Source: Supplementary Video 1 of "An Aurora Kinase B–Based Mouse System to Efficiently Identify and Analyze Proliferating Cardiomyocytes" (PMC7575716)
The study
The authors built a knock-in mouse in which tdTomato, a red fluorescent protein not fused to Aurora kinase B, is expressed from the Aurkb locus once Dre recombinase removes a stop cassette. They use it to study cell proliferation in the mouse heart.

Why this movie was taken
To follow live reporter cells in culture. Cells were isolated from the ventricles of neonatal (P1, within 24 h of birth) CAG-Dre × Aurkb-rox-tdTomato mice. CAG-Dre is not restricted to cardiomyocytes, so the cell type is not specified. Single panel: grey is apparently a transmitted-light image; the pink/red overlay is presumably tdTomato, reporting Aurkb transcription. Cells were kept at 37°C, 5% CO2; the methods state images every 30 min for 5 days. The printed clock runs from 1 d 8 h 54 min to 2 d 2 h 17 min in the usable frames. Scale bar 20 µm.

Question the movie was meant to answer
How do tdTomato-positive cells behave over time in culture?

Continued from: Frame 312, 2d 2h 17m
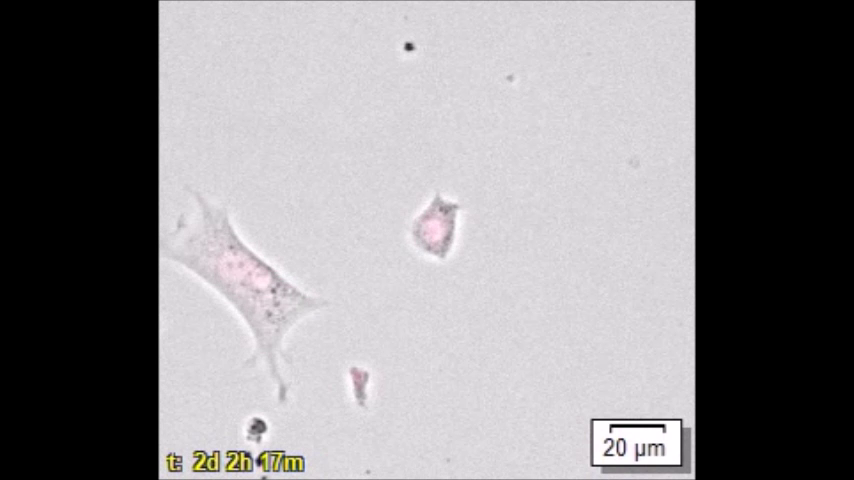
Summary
The tdTomato-positive ventricular cell crawled, rounded up, very probably divided, and gave two positive daughters. Its reporter marks Aurkb promoter activity, but lingering protein also records earlier activity. From 1d 8h 54m to 1d 11h 34m the mother migrated in interphase at about 27–32 µm/h, probably by actin-driven spreading in front and contraction behind. By 1d 12h 54m it had withdrawn its processes and rounded; its area halved while its summed signal rose about 1.6-fold, so concentration by rounding explains only part of the brightening. Two lobed bodies of similar size appeared by 1d 14h 14m. They re-adhered by 1d 15h 34m, though their border was then unclear, and bare dish separated them by 1d 16h 55m. The larger daughter spread, polarised and crawled away, alternating between stretching over several anchors and releasing its rear. Its sister stayed compact, reshaping its edge with little net movement. Both kept tdTomato to 2d 2h 17m without rounding again, although the signal faded in both at that last time, probably for an imaging reason.

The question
The movie answers this partly. One positive cell migrated, rounded (1d 12h 54m) and gave two living, positive daughters (1d 14h 14m to 1d 16h 55m), so expression here preceded a probable division. Chromosome segregation and furrowing fell between sampled frames, but renewed spreading and separation make apoptosis very unlikely. The study's second movie shows the same sequence in another positive cell: crawling, rounding with a visible furrow, then two re-spread positive daughters. Afterwards the daughters behaved differently, and both remained positive for about 12 hours (to 2d 2h 17m) without dividing again, so signal alone does not predict imminent division. Two lineages cannot show how often positive cells divide, and without a lineage marker this fibroblast-like cell cannot speak for cardiomyocytes.

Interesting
First, the sisters differed in spread area and motility throughout. From 1d 15h 34m to 2d 0h 56m the larger held about three to four times as much summed tdTomato, although the two bodies at 1d 14h 14m were nearly equal. Unequal inheritance is therefore likely, perhaps settled after cleavage began by cytoplasm moving through an open bridge or a partly regressing furrow; display scaling makes the ratio approximate. Volume imaging and adhesion markers across several divisions would test it.

Second, the larger daughter repeatedly showed more than one pale, tdTomato-rich area, usually a larger one with nucleolus-like spots and a smaller one within about 12 µm. Faulty segregation, perhaps a multipolar mitosis with incomplete cleavage, could make it binucleate; a lobed nucleus or vacuole is also possible. One daughter in the second movie also appears to have two adjacent nuclei. Confidence is low. Live H2B and membrane labels would decide.

Third, the small neighbour was untinted at 1d 8h 54m, briefly tinted at 1d 11h 34m, nearly grey at 1d 12h 54m, and tinted at every time from 1d 14h 14m. It was equally compact at the start, so thickness alone does not explain the tint, and from 1d 15h 34m it clearly exceeded that of the dead body nearby. Untinted cells in the second movie stay close to background, which makes general autofluorescence or colour spread less likely. It may have activated the reporter, or taken up material after touching the positive cell at 1d 10h 14m. Confidence is low. Raw fluorescence, reporter-free controls and co-culture with reporter-negative cells would separate these.

